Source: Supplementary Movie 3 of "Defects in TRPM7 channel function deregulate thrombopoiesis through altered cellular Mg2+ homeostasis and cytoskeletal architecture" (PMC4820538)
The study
The authors delete TRPM7, a cation channel that also carries a kinase domain, in mouse megakaryocytes and platelets, and study how platelets are made. Megakaryocytes are large bone marrow cells that can extend protrusions (proplatelets) into marrow blood vessels (sinusoids).

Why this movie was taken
To watch mutant megakaryocytes in the living animal. It is intravital two-photon imaging of skull bone marrow in an anaesthetised Trpm7 fl/fl-Pf4Cre mouse, in one panel. Green: anti-GPIX Alexa Fluor 488 antibody, labelling megakaryocytes and platelets. Red: injected rhodamine dextran, labelling the vessels. A white arrow is drawn on the first frame. The printed clock runs from 00:00 to 29:55 min, about 5 s per distinct frame. Scale bar 50 µm.

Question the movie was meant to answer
What do the megakaryocytes and any protrusions from them do over about 30 min, in shape, position and connection to the cell body?

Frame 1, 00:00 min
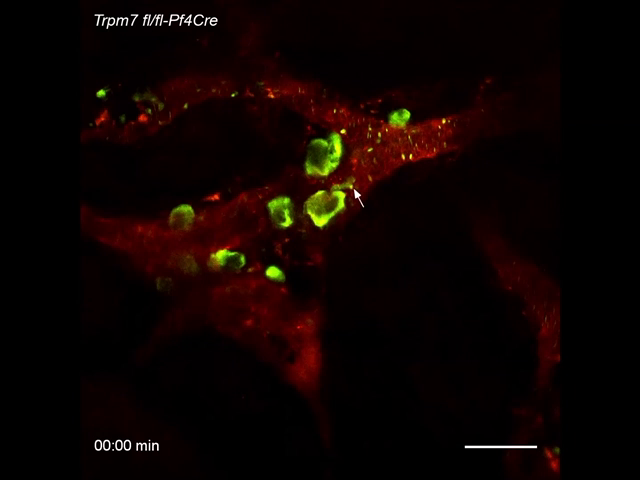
Mature megakaryocytes sit against the marrow's sinusoids, thin-walled vessels into which they push extensions of their own membrane that are finally shed into flow to become platelets. In culture these proplatelets are thin and lengthen as microtubule bundles slide; in living mouse marrow most megakaryocytes were found to enter the vessel as thicker protrusions, over 3 µm wide and without such bundles (PMC6211653). A short, thick process is therefore not abnormal by shape alone. In this mouse, Pf4-Cre removes both the channel and the kinase of TRPM7 from the megakaryocyte lineage. TRPM7 carries Mg2+, Ca2+ and Zn2+, and in other cells it influences myosin II and adhesion, so its loss could plausibly disturb how a protrusion grows, holds its shape or detaches.

At the start, several GPIX-positive megakaryocytes, the larger about 25–30 µm across, lie along or over a branching, dextran-filled sinusoid. Many show a bright rim around a dim interior, as expected from an antibody bound to surface GPIX and a large unlabelled nucleus. Most are rounded and without visible extensions. One, at the vessel junction, has a short, thick, dimmer protrusion of roughly 15 µm (arrow) that reaches into the dextran-labelled area, probably the lumen; in a single optical plane, its link to the cell body is not certain. Small GPIX-positive streaks in the upper branch are probably circulating platelets smeared by flow, so that vessel appears perfused. Whether the protrusion extends, retracts or is released cannot be told yet.

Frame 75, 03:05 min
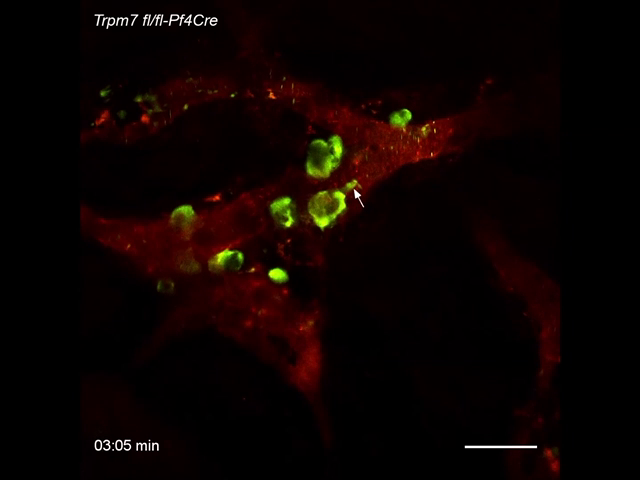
The arrowed megakaryocyte keeps its protrusion but does not lengthen it. The tip stays almost where it was in the vessel while the base changes. The protrusion first lay as a dim band alongside the cell, apparently separated from it by a thin gap. From about 2 min it joins the cell's vessel-facing shoulder, and it now stands out as a stub of about 10 µm with a slightly swollen end. This makes the link to the cell body, uncertain at the start, much more convincing.

The shaft may have swung or been drawn in at its base, by flow or by actomyosin tension. A small focus shift could also bring the junction into view, since other megakaryocytes change their outlines slightly too. In wild-type marrow, proplatelets can lengthen by micrometres per minute, so three minutes without tip advance suggests a stalled process, though pauses are normal as well.

The other megakaryocytes remain rounded and put out no clear new protrusion, while GPIX-positive streaks, probably platelets, keep passing, so flow continues.

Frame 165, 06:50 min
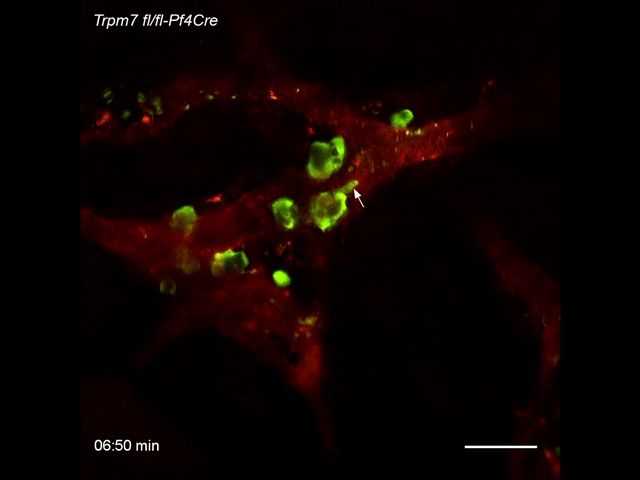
The arrowed megakaryocyte holds its protrusion in a near-steady state: after almost seven minutes it has neither lengthened appreciably nor shed its end. The stub stays attached at the vessel-facing shoulder, about 10–13 µm long, with its tip almost fixed. Its shaft and end vary slightly in outline, but no more than expected from small focus changes. The persistent connection strengthens the view that this is an extension of the cell, not a passing fragment.

Platelet-like GPIX-positive streaks keep crossing the adjoining vessel, yet the stub does not stream out or bend visibly. It may be stiff, partly anchored to the vessel wall, or sheltered from the fastest flow. Microtubule sliding could be balanced by actomyosin tension, consistent with a TRPM7-related defect, but the movie shows neither force, and a normal pause remains possible.

The neighbouring megakaryocytes extend no clear protrusions; their modest outline changes and shared small shift probably reflect tissue drift.

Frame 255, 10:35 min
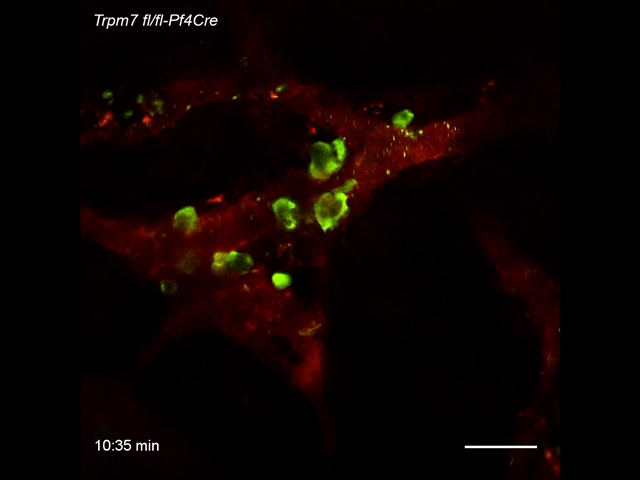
The arrowed megakaryocyte still neither extends nor releases its protrusion. After more than ten minutes it remains a stub of about 10–13 µm on the vessel-facing shoulder, with its tip almost fixed. Its outer part now looks broader and blunter, instead of drawn out into a thin shaft. Actomyosin tension could be holding the process short, or its membrane could be bunching there, but a slight focus change could produce the same outline. Brief bright spots at the tip come and go like passing platelets, so they are not evidence of growth or shedding.

More GPIX-positive streaks cross the junction and the neighbouring branches, so flow is maintained while the stub stays put; this weakens lack of perfusion as the reason for the stall. The small GPIX-positive cell on the opposite wall now keeps a patch of GPIX against its vessel side. Its beads and short strands rearrange from frame to frame, but the patch stays in one place through most of this interval, while mid-stream positions hold nothing for longer than a passing streak. It is therefore tethered or adherent material, perhaps platelets caught on the wall or a short, beaded process of that cell; no stalk is clear. The other megakaryocytes still extend no clear proplatelets.

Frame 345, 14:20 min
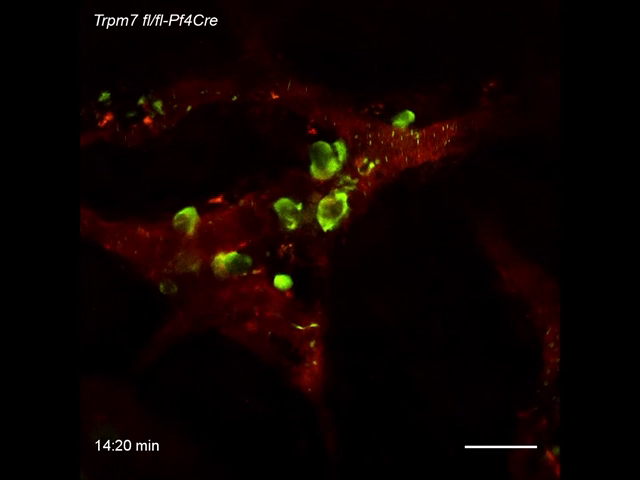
The arrowed megakaryocyte's protrusion loses its compact form, the first clear change in its steady state. The stub is still smooth at about 11 min. From 11:05 a GPIX-positive rod of about 4 µm sits just beyond its tip and stays there for more than a minute while free platelets streak past, so it is tethered or adherent. By 11:50–12:10 rounded beads of about 2–3 µm lie on the outer shaft itself. A beaded shaft is still joined to the cell at 13:30, and by 14:20 a ragged patch of strands and gaps replaces it beside the shoulder. A small looped cluster, present since about 13 min, lies farther along the vessel, separated from the patch in this plane.

The process may be breaking up, its membrane pinching into platelet-sized pieces under shear and actomyosin tension, without first lengthening into a long proplatelet. Alternatively, circulating platelets could be sticking around the tip and hiding its outline. No piece can be followed leaving the shaft, so release is not shown.

The cell body keeps its size, so any loss is small. A thin, wavy GPIX-positive strand in the lower branch could be a circulating fragment or aligned platelets. GPIX-positive material also stays against the opposite-wall cell. The other megakaryocytes still extend no clear proplatelets.

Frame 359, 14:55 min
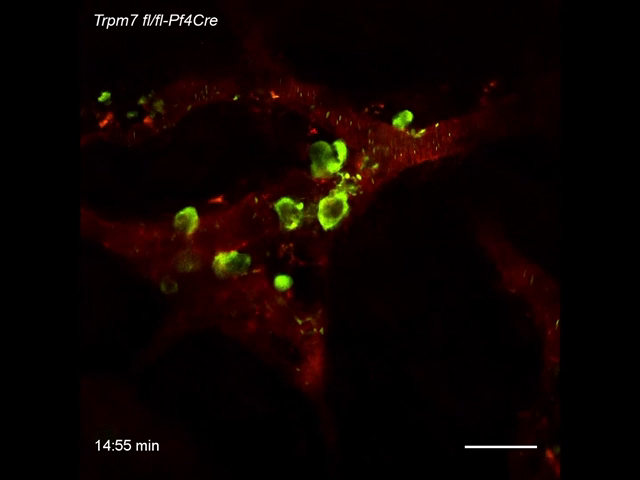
The GPIX-positive material at the arrowed megakaryocyte's shoulder is now seen as a beaded meshwork, still without a long shaft, but much of that change comes from a new optical depth. Until 14:45 it is a ragged patch of strands. Within the next 5 s bright swellings of roughly 2–3 µm, linked by thin strands, appear on its edge. In the same step the two-lobed, opposite-wall and arrowed megakaryocytes brighten, the boxy cell dims slightly, and the arrowed cell's centre darkens into a ring. The plane has therefore moved, probably revealing beads that already existed above or below the patch, although fast remodelling cannot be excluded.

Proplatelets elsewhere show similar platelet-sized beads, so the stub's membrane may be fragmenting locally. Free platelets cross the nearby vessel as brief streaks, whereas this meshwork stays beside the cell, so it is probably tethered or adherent. That fits a disintegrating protrusion, but also platelets sticking to it. The meshwork also reaches the edge of the two-lobed neighbour, which could contribute material.

The looped cluster farther along opens by about 14:35, then becomes smaller, dimmer pieces before the shift; no piece can be traced back to the stub, so release remains unproven. The megakaryocyte bodies keep their size and extend no clear long proplatelets.

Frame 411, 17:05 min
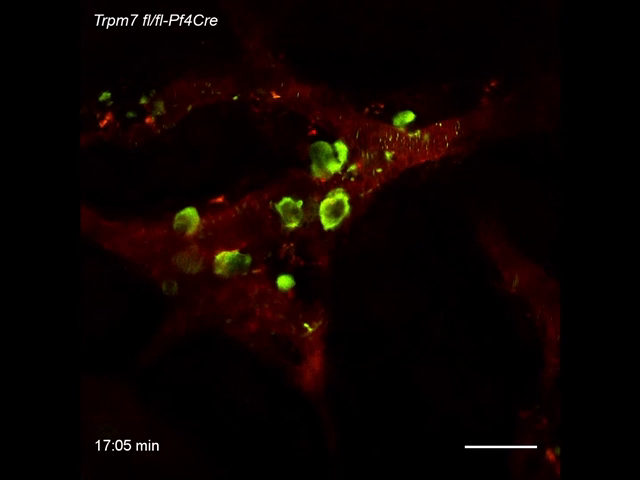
The GPIX-positive meshwork at the arrowed megakaryocyte's shoulder comes apart within about a minute, leaving no long proplatelet. Its strands still bridge toward the two-lobed neighbour at 15:20. Between about 15:30 and 16:00 the link to the arrowed cell is lost, with no shared change in the other cells, so this break-up is probably real and not a depth shift. The material becomes separate, platelet-sized or slightly larger pieces spread into the vessel junction, and a clump stays against the neighbour. The pieces thin out, and by 17:05 a few remain, mostly near the neighbour, while the arrowed cell's shoulder is rounded with no distinct stub.

This could be the stub fragmenting into flow, probably by shear and actomyosin-driven pinching at weak points. However, similar strands and loops come and go in the lower branch, away from any visible megakaryocyte stalk, so slowed circulating platelets may have formed part or all of the meshwork. No piece can be followed from the cell. The plane has also moved since the smooth stub was last seen, so part of that stub could persist at its old depth, or have retracted.

The arrowed cell body does not visibly shrink, so any shedding is minor; the other megakaryocytes still extend no clear proplatelets.

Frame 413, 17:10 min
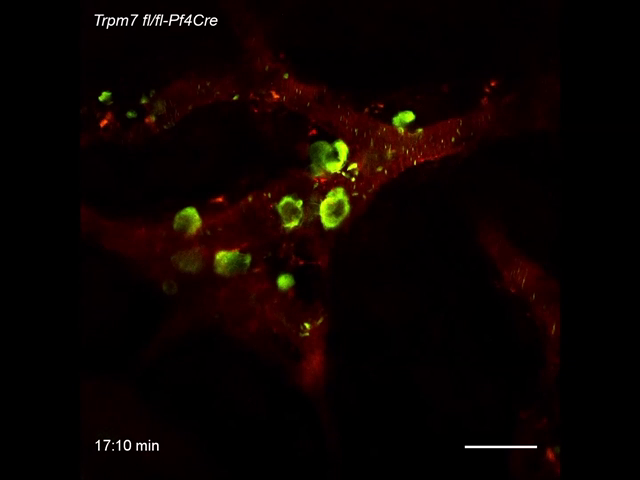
The GPIX-positive fragments at the vessel junction have not all washed away. A cluster still sits against the two-lobed megakaryocyte, while the ring-shaped megakaryocyte beside it (the arrowed cell) keeps a rounded edge with no stub in this plane. Within 5 s, a dim patch there resolves into brighter, separate pieces of about 2–4 µm, some lined up like beads that nearly touch the cell's edge. They may be remnants of a broken protrusion, or platelets held at the cell surface. No continuous shaft links them to either cell, so origin and release remain unproven.

New growth is unlikely: vessel walls and platelet streaks sharpen in the upper branch and in a distant vessel at the same moment, which points to a small focus shift, perhaps from breathing. The cluster was already in place, only dimmer, just before it, so some GPIX-positive material has stayed at the neighbour's edge while the rest thinned out.

Platelets still stream past, so flow continues, and the megakaryocyte bodies neither shrink nor extend long proplatelets.

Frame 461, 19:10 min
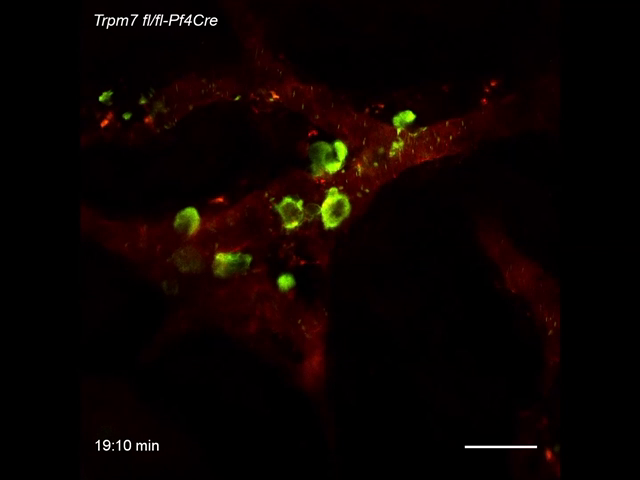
The ring-shaped megakaryocyte at the junction forms a small, blunt knob rather than a long proplatelet. Its pole facing the two-lobed neighbour is only a low shoulder until about 17:50, points outward by 18:30, and by 19:10 carries a rounded bud of about 5 µm. Cortical tension could be bulging the membrane there, or microtubules could be starting a process; the part may also have tilted into focus.

A thin, weakly GPIX-positive loop, faint at 17:10, becomes a distinct outline about 10 µm wide between this cell and its smaller neighbour. It could be a bleb, a thin membrane process, or the edge of another cell.

The fragments beside the two-lobed megakaryocyte disperse by about 18:10, so they were not firmly anchored. Similar clusters then gather by the smaller megakaryocyte, mostly clearing by 19:10, and near the cell on the opposite wall. This recurrence at several sites favours slowed circulating platelets or fragments over shedding from one stub, though local release remains possible.

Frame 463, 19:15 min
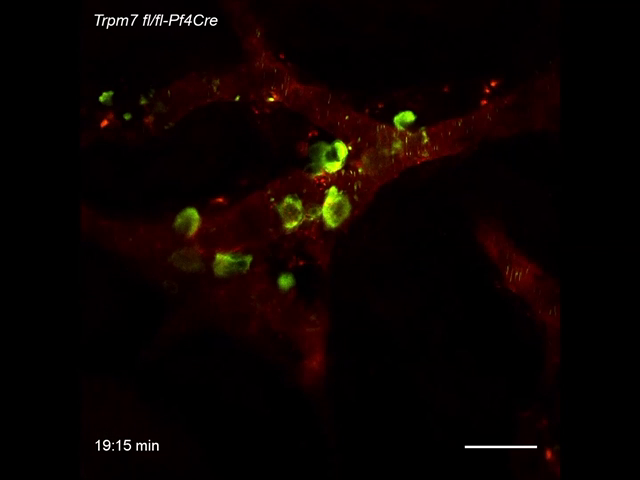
The megakaryocytes probably did not remodel in these 5 s; the imaging plane now cuts them at a slightly different depth. Several widely separated cells change outline together: the two-lobed megakaryocyte closes its bright rim around a dark centre, the box-shaped one shows a clearer hollow end, and the ring-shaped one fills in. Platelet streaks also appear in the distant vessel at the same moment.

The ring-shaped megakaryocyte keeps its knob through this shift, now more tapered and continuous with the cell body. That supports a real bulge of its surface, but gives no evidence of lengthening.

The thin GPIX-positive loop shrinks and looks denser, with short strands toward the smaller neighbour. A hollow rounded body, such as a bleb or small cell, would look like this when cut nearer its pole, though collapse of a membrane process cannot be excluded.

Platelets keep streaming past, and no long proplatelet or traceable release is seen.

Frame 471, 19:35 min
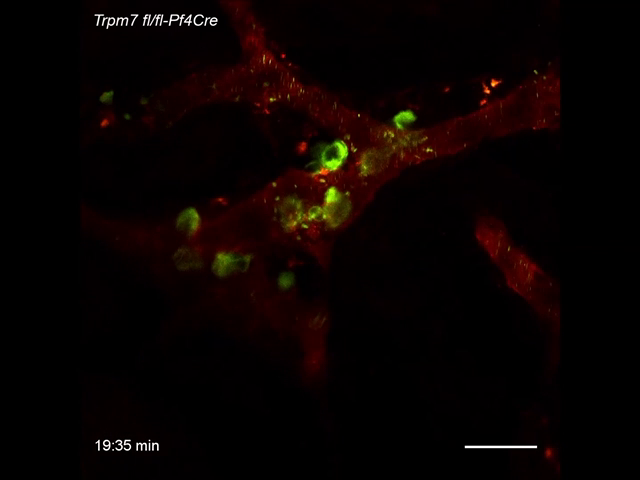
The megakaryocytes still send out no long proplatelet, and most of the change by 19:35 comes from the imaging plane moving further. It has slid since 19:15, and between 19:30 and 19:35 several cell bodies dim together while a distant vessel stays sharp. The knobbed megakaryocyte keeps its blunt bulge bright as its body fades, so the bulge probably lies at a different depth from the main body; it has not clearly lengthened.

The body between this cell and its smaller neighbour returns as a compact ring of about 8 µm, which argues against collapse and favours a rounded bleb or small cell. Small GPIX-positive pieces beside it may be platelets or fragments.

In the vessel junction, bright GPIX-positive pieces had already formed a patchy band from the opposite-wall cell toward the two-lobed megakaryocyte. As the plane slides, that band gives way to a dim, more even mass, about 15–20 µm wide at its lower end. Because the mass emerges in step with the fading of other cells, it is probably a body at this new depth, such as an out-of-focus megakaryocyte or broad protrusion with pieces on or around it, and not material that gathered within seconds. No attachment is resolved.

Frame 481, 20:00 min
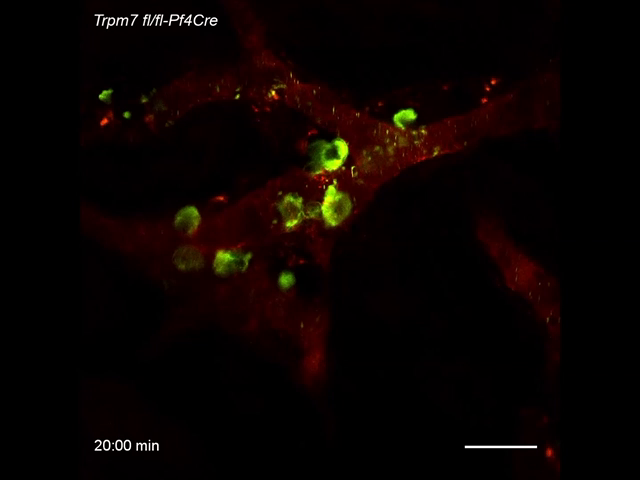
The megakaryocytes hold their shape for about 20 s, and the abrupt change between 19:55 and 20:00 is another depth shift: several cell bodies brighten together while the distant vessel blurs. The knobbed megakaryocyte keeps its blunt bulge throughout. In the new plane the bulge joins the bright cell rim and looks narrower at its tip, with a few small GPIX-positive pieces just beyond. These could be a short beaded end or passing platelets; elongation is not shown.

The hollow body beside it persists in both planes, with thin strands running to the smaller neighbour. That favours a bleb or small cell tethered there over a chance platelet cluster.

The dim mass in the vessel junction stays for at least 20 s with a rounded edge, then breaks into faint patches as the plane shifts. Its steadiness while platelets stream past supports a stationary body at another depth, perhaps a megakaryocyte, a broad protrusion or adherent platelets. No release can be traced.

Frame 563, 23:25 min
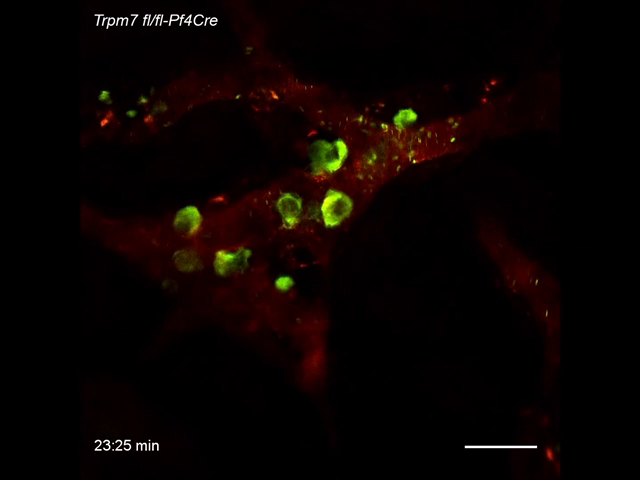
The knobbed megakaryocyte loses its bulge instead of extending it into a proplatelet. The knob is a short, blunt cone until about 20:50, is low by 21:40, and only a shallow, angular shoulder remains at 23:25. The small pieces beyond its tip leave within the first half minute, which weakens my suggestion of a beaded end. Cortical actomyosin could have drawn the bulge back, though a change in depth may contribute: the hollow body beside it also fades, and a faint cell appears near the lower group by 23:25.

GPIX-positive material gathers again beside the two-lobed megakaryocyte. A short curved piece at 20:35 is followed at 21:40 by a beaded cluster about 15–20 µm long, which loosens by 22:20, shrinks to a small loop by 22:50 and is mostly gone by 23:25. No stalk joins it to that cell, and the cell body does not visibly shrink. The cluster lies along the near edge of the dim rounded mass in the junction, which still shows faintly here. Platelets or fragments may therefore be slowing or sticking around that body, or being shed from it. A second patch stays against the opposite-wall cell throughout. No megakaryocyte grows a long proplatelet.

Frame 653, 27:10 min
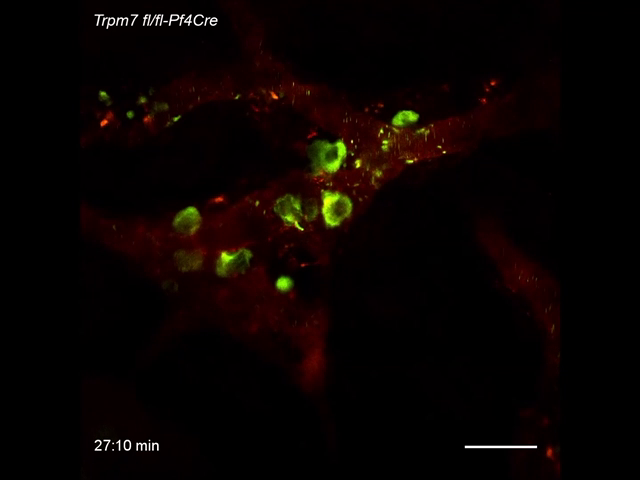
The smaller megakaryocyte beside the ring-shaped cell acquires the most proplatelet-like feature of this interval. Its lower pole brightens from about 26:50, a short strand stands out at 27:05, and by 27:10 it is a curved, GPIX-positive strand roughly 8 µm long that meets the cell's edge. A process that long within about 10 s would be several times faster than the roughly 13 µm per minute of the proplatelet tip in this study's wild-type movie. A fragment caught against the cell, or membrane pulled out by flow, is therefore likelier than microtubule-driven growth. Similar free pieces are common nearby, including a looped chain beside the two-lobed megakaryocyte at about 26:00 and a curved rod that stays near its edge from 26:20 to 27:10.

That cell also changes from a clear ring with a narrow neck to a fuller, angular outline by 25:20. The hollow body next to it returns in the same place and persists, so its earlier fading was probably a depth change, and a small stationary cell now seems likelier than a transient bleb.

The ring-shaped megakaryocyte does not regrow its stub; only small bumps appear on its rim. Platelet streaks show flow continuing, and no release can be traced.

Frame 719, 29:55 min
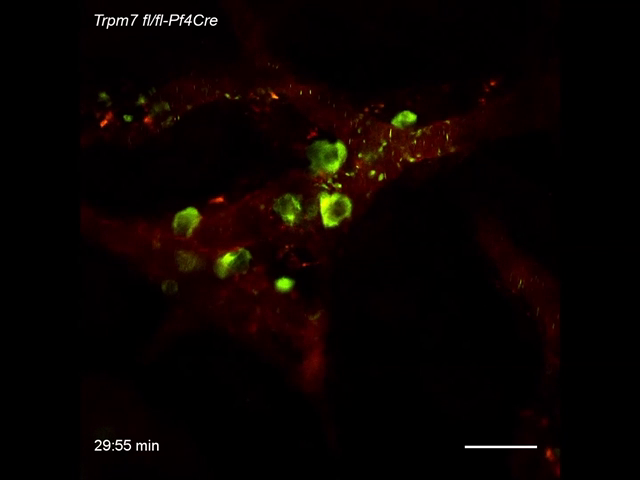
The smaller megakaryocyte does not keep its curved strand: it shortens at its attachment from 27:20 and has gone by 27:40, leaving no stalk. A caught GPIX-positive fragment or a flow-drawn tether is likelier than a growing proplatelet. The hollow body beside this cell persists, supporting a small stationary cell.

Platelets or fragments keep gathering and dispersing in the junction. A bright patch about 11 µm wide spreads below the opposite-wall cell at 28:00–28:40, tightens to a clump of about 8 µm that stays until 29:10, then flattens along the wall and fades by 29:45. It may be adherent platelets or a short process of that cell; no stalk is resolved. Short pieces also collect between the two-lobed and ring-shaped megakaryocytes from 28:45. Similar pieces appear briefly in the lower branch, away from any visible stalk, which favours slowed circulating material for at least some of them. The ring-shaped cell grows more angular but regrows no stub, and slow outline changes in several cells suggest that the depth is drifting.

Over 30 minutes, the only clearly attached protrusion stayed short, turned ragged and was lost from view, without traceable release. The imaging plane moved at 14:50 and did not clearly return, so its end is uncertain. This fits impaired proplatelet extension without TRPM7, but this movie alone cannot establish the cause.

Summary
Marrow megakaryocytes push extensions into sinusoids, where cell forces and blood flow help divide and release them as platelets. Here the lineage lacks TRPM7. At 00:00 one megakaryocyte at a vessel junction has a short, thick process. Its link to the cell body becomes convincing by 03:05, and it stays about 10–13 µm long until about 11 min. From 11:05 platelet-sized pieces are held at its tip and shaft, and by 14:20 it is ragged. A depth shift at 14:50 brings a beaded GPIX-positive meshwork into view; in that new plane the meshwork separates from the cell by about 16:00. The process may have fragmented, retracted, stayed at its old depth or been hidden by adherent platelets; no piece can be followed leaving it. The same cell shows a blunt bulge of about 5 µm from 18:30, reduced to a low shoulder by 23:25. Neighbouring megakaryocytes stay compact and grow no clear long proplatelet, although changing GPIX-positive material stays against the opposite-wall cell for much of the movie. Platelet-like streaks show that flow continues through 29:55. Abrupt changes shared by separate cells at 14:50, 17:10, 19:15, 19:35 and 20:00 are probably depth shifts.

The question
The movie answers this partly. The megakaryocyte bodies stay in place and keep roughly their size for 30 min, with modest outline changes. The only clearly attached protrusion barely lengthens (00:00–10:35), becomes ragged by 14:20 and is not seen after about 16:00. A blunt bulge at a similar pole (clear at 20:00) does not become a proplatelet, and by 29:55 no stub is visible. The frames do not settle how the first process ended, because the plane moved at 14:50 without clearly returning, and free GPIX-positive pieces crowd the site. In the study's wild-type movie, a thin proplatelet advances about 28 µm in the first 2 min, reaches roughly 90 µm, and is lost from view by about 7 min. Another mutant movie shows short, bulky protrusions that stay at the cell for 30 min. Stalled extension fits that contrast, but these are single examples, and most megakaryocytes in normal mouse marrow also enter vessels as thick protrusions (PMC6211653), so shape alone cannot show the cause.

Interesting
1. GPIX-positive loops and beaded pieces repeatedly gather and disperse at the junction and in the lower branch (14:20, 17:10, 21:40, 29:55). At the junction they often lie around a dim, rounded, stationary mass that is clearest at 19:40, perhaps a megakaryocyte or broad protrusion at another depth. They could be adherent or slowed platelets, fragments, or material shed from that body. Confidence: high that they recur, moderate that the mass is stationary, low on origin. Test: fast volumetric imaging with sparsely labelled megakaryocytes and transfused, differently labelled platelets, compared with controls.

2. The same megakaryocyte bulges again at its junction-facing pole after losing its stub. That pole may keep a microtubule or adhesion site that starts processes but cannot sustain them. Confidence: moderate to low, given depth shifts. Test: image tubulin and myosin II reporters in z-stacks, then inhibit myosin.

3. A hollow, weakly GPIX-positive body of about 8–10 µm persists between two megakaryocytes, joined by thin strands at 20:00. It may be a small megakaryocyte-lineage cell or a membrane outgrowth. Confidence: moderate that it is stationary, low on identity. Test: add nuclear and membrane labels in three dimensions.

